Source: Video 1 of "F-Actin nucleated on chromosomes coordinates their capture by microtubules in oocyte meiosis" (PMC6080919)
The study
The authors film live oocytes of the starfish Patiria miniata entering meiosis. The nucleus is very large (about 70 µm), and earlier work showed that both a contractile F-actin network and microtubules are needed to gather the chromosomes. They ask how these two systems are coordinated.

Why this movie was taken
To follow chromosomes and growing microtubule ends together in a live oocyte with no drug treatment described. EB3-3mCherry (gray) marks growing microtubule plus-tips; H2B-3mEGFP (cyan) marks chromosomes. Single panel showing the nuclear region; each frame is a single confocal section, so objects can move in and out of the plane. The two centrosomes, which form microtubule asters, lie at the animal pole, a position at the cell cortex. Filming is described as starting at nuclear envelope breakdown. The frame interval is not stated, and no clock or scale bar is visible in the frames checked.

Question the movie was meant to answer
How do individual chromosomes move over time, and how does their motion relate to nearby growing microtubules?

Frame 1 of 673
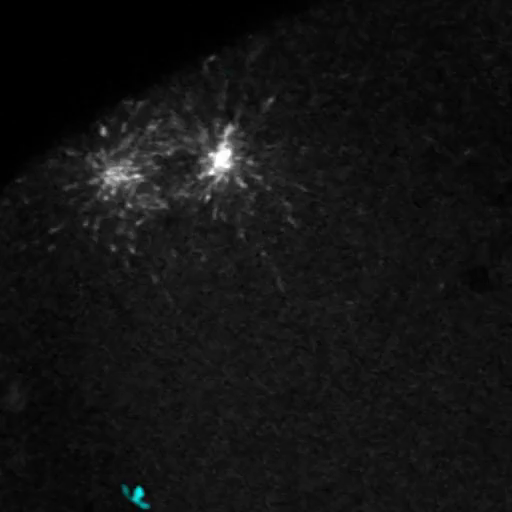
The starfish oocyte must gather chromosomes scattered through a nucleus about 70 µm wide to a small meiotic spindle at the animal pole, where its two centrosomes sit under the cortex. Each centrosome nucleates an aster of dynamic microtubules; EB3 binds only their growing plus-ends, so it shows where microtubules are extending, not every polymer present. In these oocytes, earlier work showed that after nuclear envelope breakdown a contractile F-actin network carries distant chromosomes inward, because asters alone reach too short a distance, and microtubules then capture them and bring them to the poles. Actin is unlabelled here, so its role must be inferred from how chromosomes move. The test is whether a chromosome's motion changes when growing plus-ends reach it.

At this point both asters are already active, with EB3 comets radiating from two foci near the cortex. One focus is brighter and more compact, perhaps simply because it lies better in the section. Comets become sparse away from the asters, and the only chromosome mass in this plane, marked by H2B, lies deep in the nuclear region, roughly three inter-aster distances away, with no clear comets near it. It therefore appears uncaptured; other chromosomes are probably out of plane.

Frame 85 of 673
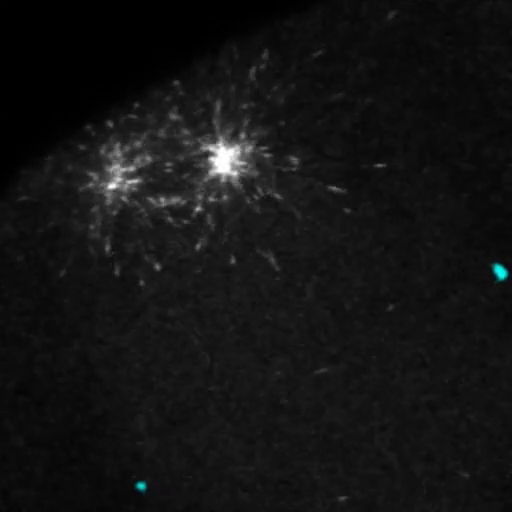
The chromosomes still seem to be in the transport phase that precedes microtubule capture. A second chromosome has come into view at the lateral side of the nuclear region and creeps steadily inward and toward the animal pole. It is still more than two inter-aster distances from the nearer centrosome, and no comet track visibly connects them. The deep chromosome shifts only slightly poleward; its shrinking, simpler outline probably means it is rotating or leaving the section. Slow inward drift of both without obvious plus-end contact fits the contractile actin network known from earlier work, though a microtubule that is not growing would be invisible to EB3.

The asters keep their spacing while their plus-ends turn over continually. By now some comets from the brighter aster reach farther toward the lateral chromosome, and isolated ones appear deep in the nuclear region. These scattered comets may cap long astral microtubules whose paths cross the plane, so microtubules are probably beginning to explore this space, but I see no capture yet.

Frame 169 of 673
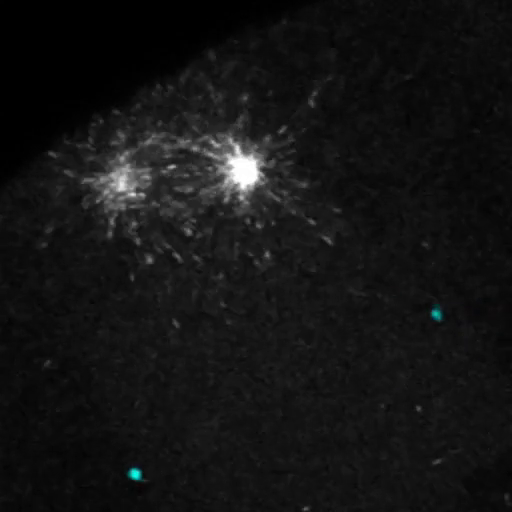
The chromosomes still drift inward without convincing capture, while the asters become more active. The lateral chromosome now in view is not the one described earlier: that one crept toward the brighter aster and faded from the section, overlapping briefly with a second that had appeared deeper. This newcomer moves inward at a similar, steady pace, more across the nuclear region than straight at the centrosome. A third chromosome flickers in and out of the plane, and the deep one advances poleward more slowly. Steady drift without a sudden acceleration or an aligned comet track fits actin-driven transport, although motion out of the plane limits any speed comparison.

EB3 intensifies at the brighter aster, and comets form an arched path between the two asters on their cortical side. More microtubule nucleation probably contributes, but the centrosome may also be better centred in the section. The asters have separated slightly, perhaps pushed by microtubules overlapping between them, an early step toward a bipolar spindle.

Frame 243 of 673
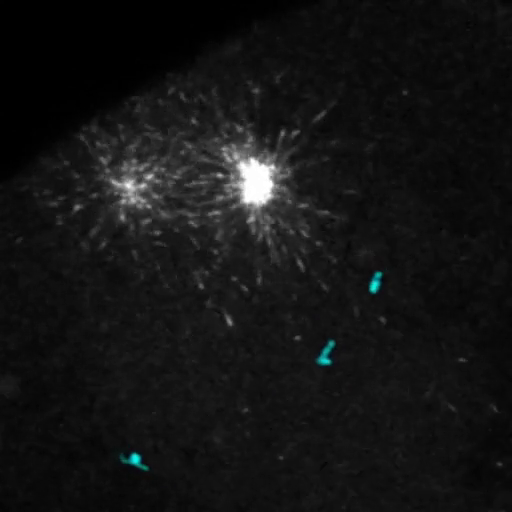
The lateral chromosome may be passing from slow drift to microtubule-driven transport, although capture itself is not resolved. It first creeps inward as before. Then, from about the middle of this interval, it accelerates to roughly four times that speed near frame 225, first mostly across the nuclear region and then more directly toward the brighter aster. It is already slowing when it ends just over one inter-aster distance from that centrosome. Its neighbour deeper in the nuclear region, now in section as a bent rod, and the deepest chromosome both continue to creep.

Because only one chromosome clearly speeds up, a local attachment, probably near its kinetochores, explains this better than faster contraction of the whole actin network. The plus-ends give little support, however: hardly any comets lie near it during its fastest stretch, a few come close only as it slows, and no track joins it to the centrosome. A microtubule that is not growing would be missed here, and uneven actin contraction or motion through the plane remains possible.

EB3 brightens and broadens further at the nearer aster, consistent with greater microtubule growth, which would extend its capture range.

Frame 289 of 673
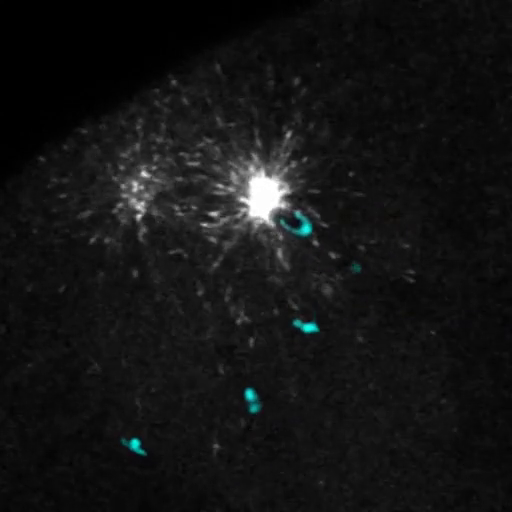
Two chromosomes start running poleward almost together, the clearest sign yet that transport has changed. The middle one creeps and reorients, then from about frame 275 accelerates roughly eightfold, with comets just ahead of it. Another, which enters the plane between it and the deepest, accelerates about fivefold within the same few frames, although it starts farther out, about 1.8 rather than 1.3 inter-aster distances from the brighter centrosome, with few comets nearby. The deepest chromosome stays slow, so the field is not simply drifting.

Such matched starts suggest a shared trigger rather than plus-ends reaching each chromosome in turn. In starfish oocytes, actin patches on chromosomes are reported to block early kinetochore-microtubule contact (PMC10014578); their loss could be the trigger, but actin is unlabelled here. The lateral chromosome fits: it loses its earlier speed, then creeps and fades from the section although comets now surround it, so nearby growing tips alone do not start a run.

A further chromosome enters inside the brighter aster's comet field and closes to about 0.4 inter-aster distance, partly because the aster shifts inward. It lies as an open loop with its ends facing the pole, as if drawn by its kinetochores. The other aster looks diffuse, probably because it is leaving the plane.

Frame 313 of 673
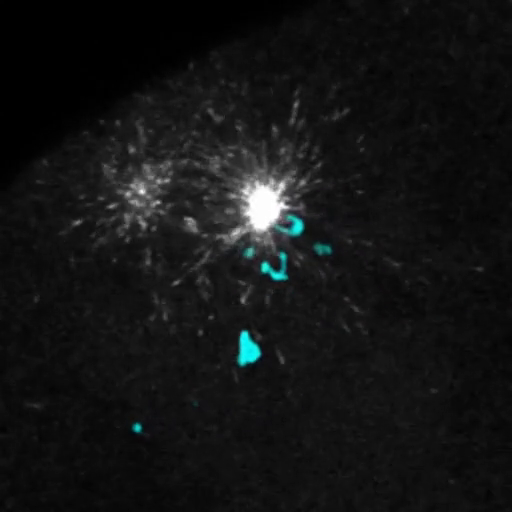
All the chromosomes still travelling speed up in this interval, and the middle one gives the clearest case for microtubule capture. It halves its distance to the brighter centrosome to about half an inter-aster distance. Early in the run a line of EB3 comets from that aster reaches its leading end. It then opens into a V with both ends toward the pole, probably because kinetochore regions are pulled while the rest trails. Its speed falls to about half as it nears the pole, where the open-loop chromosome holds station. Growing tips mark outward polymerization, so the pull probably comes from kinetochore motors or shrinking microtubules, neither visible here.

The next chromosome, which began its run together with the middle one, keeps moving poleward roughly three times faster than the deepest. Uniform actin contraction should bring distant cargo in faster, so this order favours microtubule help near the aster, though out-of-plane motion could mislead. The lateral chromosome now restarts, reaching about six times its creeping speed, and even the deepest moves two to three times faster than before. Near-simultaneous acceleration across such different distances suggests a change shared through the nuclear region, perhaps release from actin or a pulse of its contraction, added to local pulling. Another H2B profile appears beneath the aster.

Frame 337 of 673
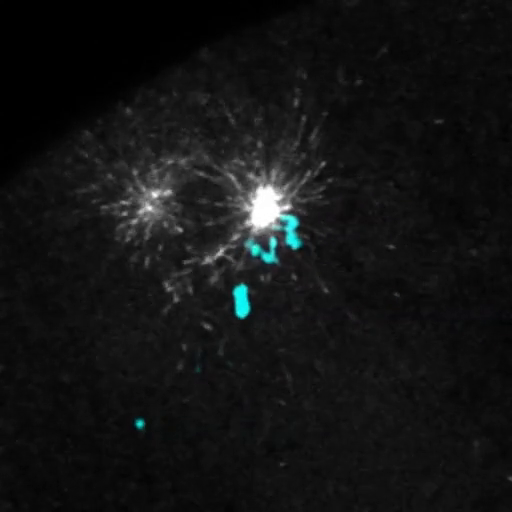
Chromosomes are now accumulating at the brighter aster, and the one following the middle chromosome behaves increasingly like microtubule cargo. It keeps running poleward, closing from about 1.2 to 0.85 inter-aster distances from that centrosome, while the small H2B profile far from the asters falls back to a creep. It changes from a wedge to a rod lying along its path, which could mean a pull on its leading end, though rotation or a different section could look the same. A few comets lie ahead of it early on, but no track joins them, so capture is still inferred.

The middle chromosome, still a V, approaches more slowly, and the lateral one closes in beside the open loop. Probably poleward pulling is now opposed by crowding or by microtubules pushing on chromosome arms.

EB3 comets form a branched path from the brighter aster into the nuclear region, probably several microtubules sharing a route. The other aster sharpens again, supporting the view that its diffuseness reflected focus. The two asters also begin to close, by about 10%, as cargo arrives; inward forces or tilt of their axis could do this.

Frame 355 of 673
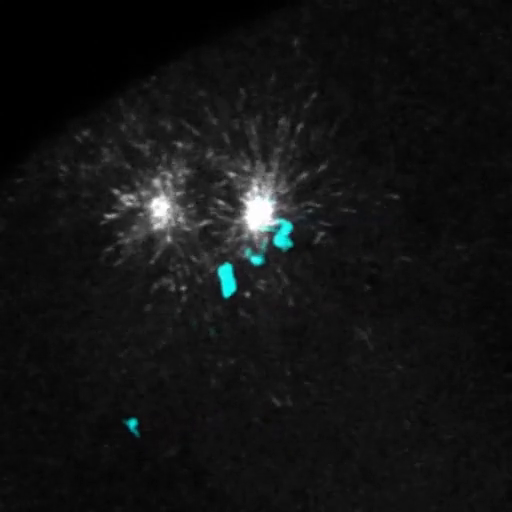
The rod-shaped chromosome stays on its poleward run while the small H2B profile far from the asters makes almost no net headway, so the transport near the asters still looks local. The rod closes from about 0.85 to 0.65 of the previous frame's inter-aster distance from the brighter centrosome, partly because that aster shifts inward and toward the rod. Late in the interval the rod tilts, and its path bends toward the space between the asters. Microtubules from both asters may now pull on it, but comets near its leading end form no track to either centrosome. Two dim H2B profiles behind the rod also move poleward early on, while the far profile stands still, which again argues against uniform contraction alone.

Midway, the V is abruptly reduced to fragments, those dim profiles and the branched comet path vanish, and the other aster sharpens. Such simultaneous changes point to a different optical section rather than chromosome remodelling. H2B now overlaps the brighter aster, so more chromosome material probably lies at that pole.

The asters end about 15% closer together. Some of this approach is gradual, so inward forces may contribute, but tilt of their axis could also shorten the projection.

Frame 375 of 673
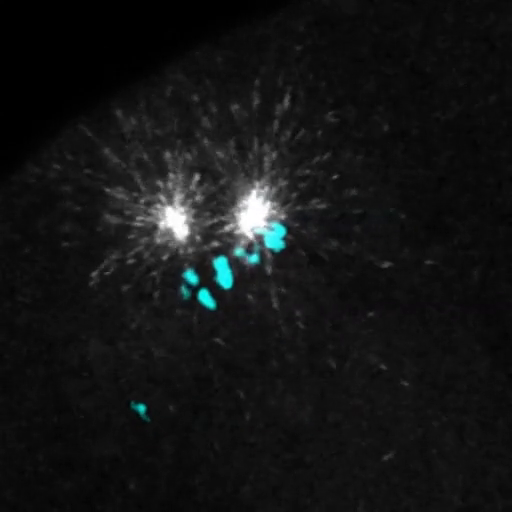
The second aster may now be taking in chromosomes too. Two H2B profiles, either two chromosomes or parts of one, enter the section beyond the rod and run poleward, fastest over the first half of the interval, then slowing. The leading one ends nearer the second centrosome than the brighter one, among sparse comets but on no clear track, so capture there is only probable, and tilted chromosomes entering the plane could exaggerate the speed.

The rod has nearly stalled, and the V and open loop mostly keep station beside the brighter pole. This fits earlier slowing near the asters, perhaps as poleward pulling meets crowding or pushing on chromosome arms. The far H2B profile does the opposite: almost still before, it starts poleward near frame 360, at about three times its usual creep, and is still gaining speed at the end. Hardly any comets lie near it, so a microtubule that is not growing, or renewed actin contraction, could be carrying it.

The asters close by roughly another fifth, mainly because the second moves inward toward its partner. Its EB3 core also brightens, through more growth or better focus.

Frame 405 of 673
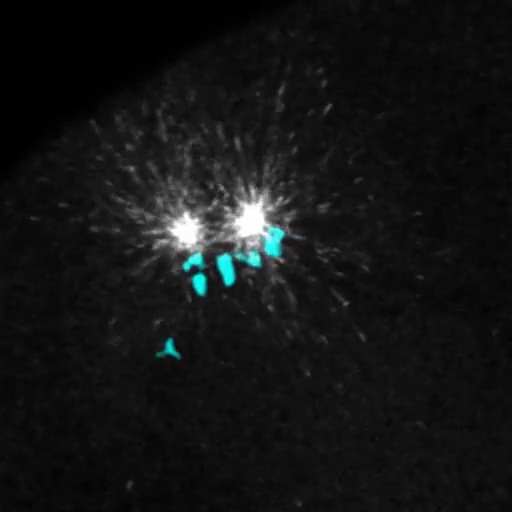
The last distant chromosome is now on a fast poleward run, which may mean capture. It keeps accelerating over the first half of the interval, peaks near frame 390 at roughly eight times its long-standing creep, and then slows by about a quarter. The run was under way before comets were common near it, but isolated EB3 comets appear beside and ahead of it as it nears top speed. Around the peak it goes from a compact, tailed profile to a three-pronged one, with a single prong facing the poles and two trailing. That is what a pull on its kinetochore region with arms lagging would produce, though rotation could look similar. It closes from about 2.5 to 1.5 of the previous inter-aster distance from the second centrosome. The lack of a connecting track leaves stable attachment unproven.

The two profiles near the second aster shorten their distance to it by a third or more, partly because that centrosome moves inward. The rod, V and open loop mostly hold station, so the gathered chromosomes now form a row beneath the poles. The asters close by another 15%.

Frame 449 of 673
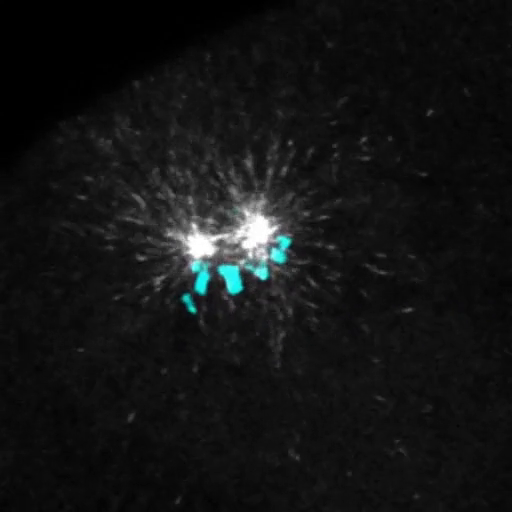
The last visible straggler is being brought into range of the second aster, probably as microtubule cargo, though capture is still unproven. It moves poleward early, pauses midway, then advances again, halving its distance to that centrosome to about one inter-aster distance. About a quarter of this comes from the centrosome moving inward. The pause comes as the straggler shrinks to a dot, and the second aster and the outermost chromosome blur and then sharpen as it resumes, so a shifted section may exaggerate the stop and start. The three-pronged chromosome is now a short rod roughly along its path, with no EB3 track joining it to a pole.

The two profiles near the second aster briefly join as one hooked body, which favours a single bent chromosome with one end toward the pole. The gathered chromosomes keep their row and shift inward with the asters.

EB3 comets now bridge the centrosomes, which end about 10% closer. Microtubules from opposite poles probably overlap there, as an early spindle needs.

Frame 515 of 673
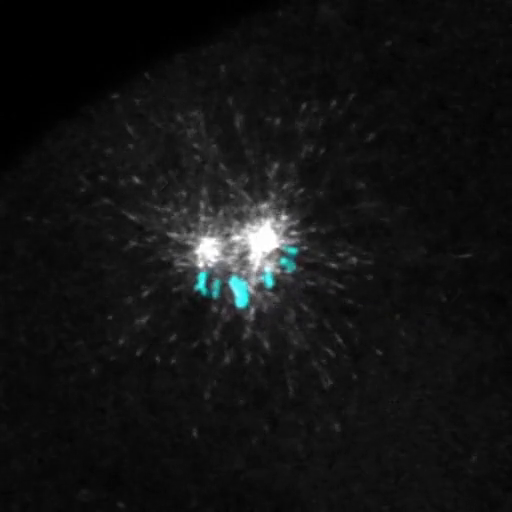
The last visible straggler has joined the gathered chromosomes, so transport in this plane is essentially finished and spindle assembly seems to be taking over. It moves poleward mainly in the first third of the interval, slows, and settles beside the hooked chromosome, closing from about one to 0.6 inter-aster distances from the second centrosome. Slowing among many comets supports microtubule delivery, but no resolved track shows its attachment.

The neighbouring chromosome and the rod end slightly farther from the poles rather than being drawn in. Probably poleward pulling is balanced by microtubules pushing on chromosome arms, although crowding or tilt could contribute. The V becomes a short rod pointing roughly toward the brighter pole, while the open loop dims and returns, probably by shifting through the plane.

The asters stop converging, and an EB3 meshwork persists between them. Overlapping microtubules may now resist inward forces. The chromosomes still lie on the nuclear side rather than between the poles, so the spindle remains immature.

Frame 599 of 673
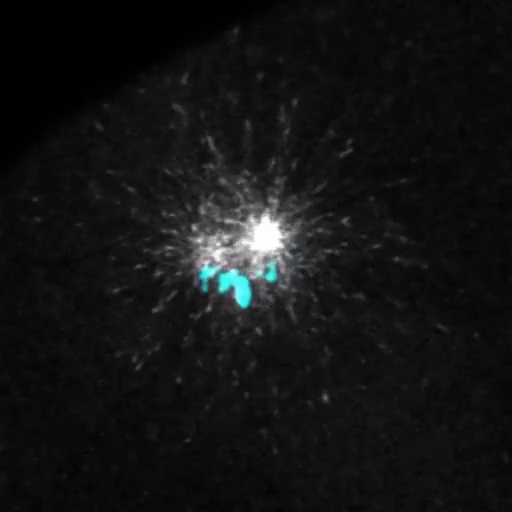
Delivery in this plane looks finished, and the chromosomes are now rearranging beneath the poles rather than being pulled in farther. The two H2B bodies under the second aster first join as a U open toward the pole, then part. The inner one moves toward the middle of the row until it overlaps the large chromosome, which barely moves. This drift toward the inter-polar region could be early congression, perhaps from kinetochores gaining attachments to both poles, or from motors pushing along chromosome arms. Rotation or overlap in projection could look similar, and no attachments are resolved.

The second aster gradually loses its compact EB3 core as the open loop fades beside the brighter aster, which stays sharp. The spindle is therefore probably tilting or drifting through the section, not losing a pole: growing tips still fill the region around and between the asters. Their true separation can no longer be judged well, and the chromosomes still lie mostly on the nuclear side, so a mature bipolar spindle is not yet visible.

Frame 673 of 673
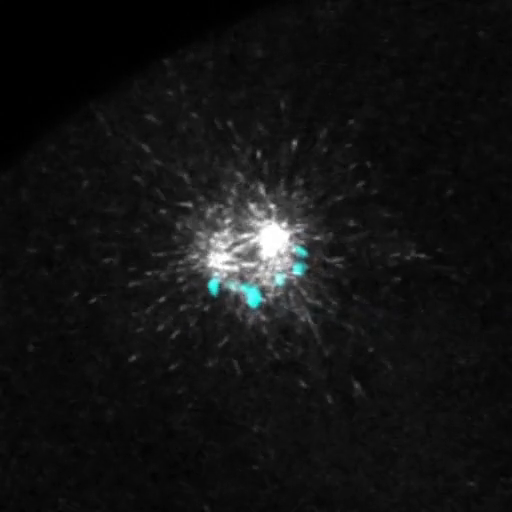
The two asters are becoming linked into an early spindle, while the captured chromosomes stay around its edge. The second aster regains a compact EB3 core about midway, supporting the view that it had drifted out of section, and aligned EB3 streaks then run between the poles. These probably mark overlapping microtubules forming bundles, though better focus also makes them clearer.

Two H2B bodies brighten in place beside the brighter aster, on the side away from its partner, where the open loop had faded. They are probably that same material coming back into the section as the spindle tilts, not new arrivals. With the others they form an arc that mostly keeps its distance from the poles, as expected if poleward pull is balanced by pushing on chromosome arms. Chromosomes beside one pole are probably not yet attached to both.

The inner body dims beside the large chromosome rather than entering the inter-polar region, which weakens my suggestion of early congression. The movie ends with chromosomes gathered but not aligned; actin-to-microtubule handover remains an inference from their motion.

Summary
After nuclear envelope breakdown, the starfish oocyte must gather chromosomes dispersed through a huge nucleus. Earlier work showed that a contractile actin network carries distant chromosomes inward and that microtubules deliver them to the centrosomes. Times here are frame numbers because the interval is unknown.

From frame 1 to about 200, chromosomes creep inward while both asters grow EB3-marked plus-ends, with no convincing capture. One lateral chromosome surges at about 205–245, then slows. Between about 275 and 300, chromosomes at very different distances accelerate poleward almost together, then slow beside the brighter pole. The clearest becomes a V with both ends poleward. From about 337 to 515, further chromosomes reach the second aster. The deepest visible straggler starts its run near frame 360, peaks near 390 and has joined by 515.

The asters first separate slightly, then from about frame 313 close to about half their frame-243 spacing by frame 449, and comets bridge them. By frame 673 streaks run between the poles, while chromosomes form an arc on their nuclear side. This is an immature spindle, without alignment.

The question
Partly. Chromosomes show two kinds of motion: slow creep (the deep chromosome until about 360, apart from a small surge near 285–315) and poleward runs several times faster, ending in a slowdown at the asters. The best case for capture is the middle chromosome at frames 275–313: it jumps with comets just ahead, and an EB3 line reaches its leading end early in the run.

Nearby growing plus-ends do not by themselves set the timing. The lateral chromosome first surged with hardly any comets close by, then crept while comets surrounded it, and ran again near 290 when others did. The middle chromosome and the one behind it started together at about 1.3 and 1.8 inter-aster distances. This suggests a shared switch. Actin patches on starfish chromosomes are reported to block early kinetochore–microtubule contact (PMC10014578), so their loss is a candidate, untested here. In one of the study's companion movies, with latrunculin B, nearby chromosomes cluster but distant ones stay scattered, as expected if actin supplies the long-range step.

The link is not proven attachment. EB3 misses shrinking and paused microtubules, kinetochores and actin are unlabelled, and one section confuses speed with motion through the plane.

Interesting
1. The asters converge as chromosomes gather, then hold their spacing (frames 313–449, then 449–673). Inward motors or shared chromosome loads may pull them together until overlapping microtubules resist. The shortening is clear, but tilt may contribute. Track the centrosomes in 3D, then inhibit dynein or kinesin-5.

2. Both asters move away from the cortex; the brighter one ends about twice as far from it as at frame 1, the other more than three times. They may loosen their cortical tethers, or be drawn inward by the contracting actin network. I am fairly confident of the projected movement, not its cause. Film centrosomes with a cortex marker, and sever astral microtubules or disrupt actin acutely.

3. Delivered chromosomes stop short of the poles in an arc (frames 449–673). Poleward pull may be balanced by chromokinesins pushing on arms, or crowding may stop them. The standoff is fairly certain, the mechanism a guess. Label kinetochores, deplete chromokinesins or cut arms with a laser, and see whether chromosomes move closer.

